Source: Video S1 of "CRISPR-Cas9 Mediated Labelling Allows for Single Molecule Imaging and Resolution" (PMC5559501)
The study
The authors use CRISPR-Cas9 to insert a fluorescent tag, mEGFP or the photoswitching protein mEos 3.2, at the N-terminal region of the α-tubulin gene TubA1B in three human cell lines (Hel 92.1.7, A549, Hek293T). The fusion is expressed from its own genomic locus rather than from a transfected plasmid. They ask how well such cells serve for super-resolution imaging.

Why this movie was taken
It belongs to the live-cell imaging part. It shows a living Hel 92.1.7 (human erythroleukaemia) cell expressing TubA1B-mEos; the single grey channel reports tagged α-tubulin. The cell was recorded continuously at about 100 fps for 100 s, and the frames were averaged; the printed clock runs from 0 to 99 s over 100 frames. It is a single panel, described as widefield (a related figure legend mentions a TIRF stream). It is the conventional view; a companion video is the SRRF (super-resolution radial fluctuation) reconstruction of the same cell. No drug or other stimulus during filming is described. Scale not stated.

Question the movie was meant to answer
What can be seen of the tagged α-tubulin in a living cell with conventional imaging, and does it change during the recording?

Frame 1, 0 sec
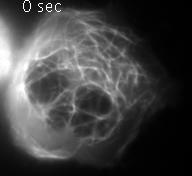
The cell's microtubules are polymers of α/β-tubulin dimers that grow and shrink mainly at their plus ends, exchanging subunits with a soluble pool while motors and cell shape bend and shift them. Here mEos-TubA1B, made from its own locus, joins that pool alongside other, untagged α-tubulins. The recording asks how much of this lattice conventional imaging resolves in an unstimulated cell, and whether it rearranges within 100 s.

At the start the cell holds an assembled, interphase-type array with no mitotic spindle, so the tagged subunit is evidently entering polymer. On the thinner, spread side, curved filaments cross in an open mesh and run along the margin; many are probably bundles or overlapping microtubules, since diffraction merges close neighbours. On the opposite side, next to a very bright neighbouring cell, haze hides most filaments, probably soluble tubulin plus out-of-focus polymer in a thicker cell body.

Several rounded compartments exclude tubulin, and filaments wrap them and run between them. They may be lobes of a folded nucleus, plausible in this megakaryocyte-like line, but without a DNA or membrane marker large vacuoles remain possible. Filaments meet at a bright focus beside one compartment, perhaps the centrosome, though overlap could look the same.

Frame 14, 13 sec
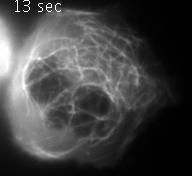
The microtubule array remodels unevenly within 13 s: its outer mesh turns over while the cage around the tubulin-free compartments keeps its layout. On the spread side, crossings shift, several long peripheral filaments fade or move, and fine filaments fill in toward the pointed margin, a few reaching slightly beyond their earlier limit. Plus-end growth, typically around 0.1 to 0.3 µm/s in other cells, could do this, as could motor-driven sliding or margin movement; no single tip can be followed here. Filaments wrapping the compartments are probably longer-lived or held in place by the surfaces they follow.

Facing the neighbour, diffuse filaments resolve from about 6 s into a sharp curved bundle hugging the compartment, through lateral gathering or a move into focus. The bright spot on that edge now looks like a junction along this bundle, favouring overlap over a centrosome. Haze there drops slightly as the bundle sharpens, which fits polymer gathering or coming into focus; because each frame's contrast seems to be rescaled, the drop cannot be read as bleaching or as tubulin leaving the soluble pool.

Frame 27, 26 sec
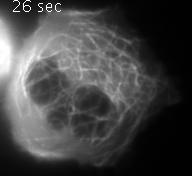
The tubulin-free compartments stay in place and the cage around them still changes less than the outer mesh, but several of its strands now loosen or bend. The bundle facing the neighbour loosens from about 17 s into several roughly parallel strands, which supports it being several microtubules rather than one. Above it, an arched filament bows outward by about 0.5 µm over 10 to 15 s while staying continuous, suggesting bending or sliding under motor force rather than regrowth.

Other strands over and between the compartments fade, probably through depolymerisation or by leaving focus. Bleaching alone would not dim them while nearby filaments stay sharp. Beside the upper compartment, a small loop emerges from diffuse signal after about 18 s; it may be a buckled microtubule or polymer skirting an organelle.

Long filaments also become clearer along the thin margin away from the neighbour, running parallel to the edge. Growth guided by the cortex is plausible, but so is the edge settling into focus.

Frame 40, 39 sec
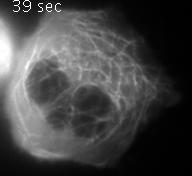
The microtubules over the upper compartment lose their order within a few seconds, while the compartment itself keeps its shape. The filament along its upper edge is smooth until about 30 s, then becomes wavy and visibly shorter, ending in a bright knot by 35 s that breaks into short pieces by 39 s. Buckling under motor-driven compression fits the waviness and the knot better than simple plus-end shrinkage, though breakage or tilting out of focus could contribute. The small loop dissolves into granular signal. The arch above dims but keeps its place and can still be traced faintly near 39 s, so it is probably sinking into haze rather than being dismantled. The bright junction facing the neighbour also disperses, further evidence against a centrosome there.

Elsewhere, a long strand sharpens along the neighbour-facing margin from about 35 s, through growth, sliding or refocusing. On the thin margin away from the neighbour, the lower stretch of the parallel filaments blurs, while one filament nearer the pointed margin stays distinct. In the outer mesh, a new crossing appears by 35 s and persists, so remodelling continues there too.

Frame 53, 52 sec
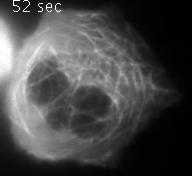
The array sends a filament into the pointed margin while the tubulin-free compartments hold position. That margin carries mostly haze until about 43 s; by 45 to 46 s a filament runs out of the mesh nearly to its tip, and it stays, sharpening by 52 s. About 3.5 µm of it becomes visible within some 2 s (the scale bar of the companion video puts the cell at about 25 µm wide), several times faster than ordinary plus-end growth, so sliding or entry into focus probably accounts for much of it.

Over the upper compartment, where order was lost, a short segment becomes a straight filament spanning its face. It could be regrowth, or a slack microtubule straightening; it must lie above or below the compartment, not through it.

In the outer mesh, a branched crossing gives way by about 46 s to a smooth arc, which a side strand joins by 52 s without interrupting it. The node beside the lower compartment persists, so a local anchor remains possible there, and parallel filaments along the thin margin below it sharpen again at 42 to 45 s, so their blurring was probably a focus effect. Facing the neighbour, strands sharpen into long parallel arcs, while the bright lower-edge bundle blurs.

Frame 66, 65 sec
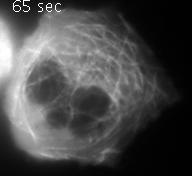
The mesh around its most persistent tracks keeps being rebuilt, and the pointed-margin filament proves temporary. From about 55 s it bends sideways, and by 61 to 65 s it is reduced to short crossing strands, while the margin itself stays put. Depolymerisation, retraction, sideways sliding or loss of focus could each contribute; the cell edge has not followed the filament.

In the outer mesh, the smooth arc stays continuous and still links an upper crossing to the node beside the lower compartment at 65 s. That crossing flares to a bright spot at 58 to 59 s, has a second spot beside it by 61 s, then dims. A flare lasting only 2 to 3 s fits overlapping or steeply tilted microtubules better than a centrosome.

Strands over the lower compartment fade, continuing a gradual loss of contrast across the compartment faces that suggests a slow focus shift as well as turnover, and the straight filament over the upper one loses its far end. Meanwhile a kinked bundle extends and brightens at the lower margin, and a straight filament becomes distinct along the upper outer edge, probably through sliding, growth or refocusing.

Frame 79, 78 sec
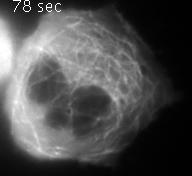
The strand bundle facing the neighbour reaches the cell's lower margin and then bends, as expected if a filament under force meets a barrier. Its lower end stops short of the margin until about 67 s, touches it by 69 s and stays fairly straight through 76 s, then shows a clear kink several micrometres behind its tip at 78 s. The end advances about 1.6 µm in 4 s, near 0.4 µm/s, rather fast for plus-end growth alone, so sliding or refocusing probably adds to it. Pushing against the cortex or motor-driven compression could both cause the kink.

Just above the upper compartment, filaments converge on a bright spot from about 72 s. It lies about 1.5 µm from where the earlier junction dispersed, so it is a new meeting point, and recurrent overlap fits better than a centrosome.

In the outer mesh, the long arc breaks up from about 73 s into a polygonal network, though the node beside the lower compartment remains. The kinked lower-margin bundle gives way to smoother strands after 76 s, so it was not a lasting track. The straight upper-edge filament softens but remains traceable, as expected of a microtubule guided along the cortex.

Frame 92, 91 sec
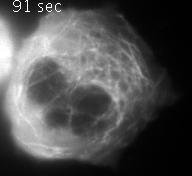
The strand bundle pressing on the lower margin does not hold its contact. Its kink is gone by 84 s, when a straight strand reaches the margin, either the same strand relaxed or a neighbour replacing it; that strand fades at its lower end by 87 s and stops well short by 91 s, while the margin stays put. Catastrophe, the switch from growth to shrinkage that can be hastened by growth against a barrier in vitro (PMC6035287), would fit, but sliding back or leaving focus is also possible.

The bright spot above the upper compartment lasts until about 84 s and then opens within 3 to 5 s into two short curved strands enclosing a small gap. It was therefore a crossing or tight bend of microtubules, not a compact body such as a centrosome.

On the spread side, polymer is redistributed rather than simply lost. Long filaments line up along the outer edge of the mesh from about 84 s, joined by a parallel strand by 89 to 91 s, and a curved bundle sharpens along the top of the lower compartment. A short filament enters the pointed margin by about 84 s and remains, while strands along the lower spread margin fade, partly perhaps through focus. The node beside the lower compartment still persists.

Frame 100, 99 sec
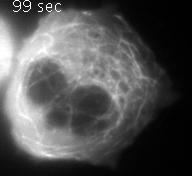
The microtubules keep bending and being rerouted to the end of the recording, while the tubulin-free compartments stay put. The strand that had withdrawn from the lower margin is only gently curved until about 94 s, then bows and is sharply bent by 96 to 99 s with its lower end almost unmoved. That suggests lateral motor force or compression rather than growth. Along that margin, a forked bundle separates into nearly parallel strands following the cortex, through sliding or a focus shift.

Above the upper compartment, the short curved strands widen into a hooked loop that is distinct from about 93 s and clear by 99 s, probably a microtubule bent back on itself. The pointed-margin filament lasts to about 95 s and is gone by 97 s, when a curved filament appears along the lower spread margin.

The node and the straight filament over the upper compartment persist, though strands across the compartments now have only about half the contrast they had at the start. Over 100 s, conventional imaging therefore shows individual tracks and bundles changing within seconds inside a lasting overall layout, but cannot separate growth, sliding and refocusing.

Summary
Microtubules are tubulin polymers that grow, shrink, slide and bend within the limits of cell shape and organelles. In this interphase-type cell, about 25 µm wide by the companion video's scale bar, mEos-TubA1B marks an array with an open mesh on the thin, spread side and a hazier, thicker side facing the neighbour. The tubulin-free compartments keep their positions to within about 0.3 µm, but the tracks around them do not keep theirs. By 26 s an arch above the upper compartment has bowed by about 0.5 µm; between 30 and 39 s a filament there becomes wavy, knots and breaks up. A filament enters the pointed margin by 46 s and is lost by 61 to 65 s; another is present from about 84 to 95 s. The strand facing the neighbour touches the lower margin at 69 s, is kinked at 78 s, is straight again by 84 s and falls short by 91 s, and a strand there bends sharply by 96 to 99 s. Motor forces and dynamic instability probably drive this. Focus probably contributes too, because contrast over the compartments falls gradually by about half.

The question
The movie answers the question partly. The tagged α-tubulin visibly enters polymer: curved filaments, bundles and crossings are distinct in the thin region at 0 and 52 s, and filaments skirt the tubulin-free compartments. In the thick side, haze hides much of the array, and by 99 s haze has risen relative to filaments and much of the mesh is granular, through focus or real reorganisation. Bleaching cannot be judged, because each frame's contrast appears to be rescaled. The array does change: comparing 0, 26, 52, 78 and 99 s shows tracks replaced while the compartments stay, and over each 13 s interval compared the outer mesh changes more than the cage around the compartments. What remains unclear is whether a line is one microtubule or several, and whether a change is growth, sliding or refocusing. The speeds help a little: about 3.5 µm of filament appearing in 2 s is too fast for ordinary plus-end growth. This video alone cannot show what SRRF adds.

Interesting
First, the tubulin-free compartments persist for 99 s with strands across their faces, such as the one over the upper compartment. They could be lobes of a folded nucleus, with microtubules lying in its grooves or over it; in another leukaemia line, HL-60, intact microtubules are needed for induced nuclear lobulation (PMC516025). Large vacuoles are possible. Confidence is high for persistence, low for identity. DNA and lamin labels with z-stacks would decide.

Second, filaments become wavy, kinked or hooked within seconds (30 to 39, 78 and 93 to 99 s), suggesting compression by motors or the cortex. Confidence is moderate, because tilting can mimic bending. Dynein or kinesin inhibition, with an EB1 plus-end marker, would separate motor force from growth.

Third, the node beside the lower compartment persists while other bright junctions disperse, flare for 2 to 3 s or open into separate strands. It could be an anchor, a centrosome or simply microtubules confined against the compartment. A strand bounding a small tubulin-free gap between the lower compartments lasts as long, which favours confinement. Confidence is low. A pericentrin or γ-tubulin label, and regrowth after cold or nocodazole depolymerisation, would test whether the node nucleates microtubules.

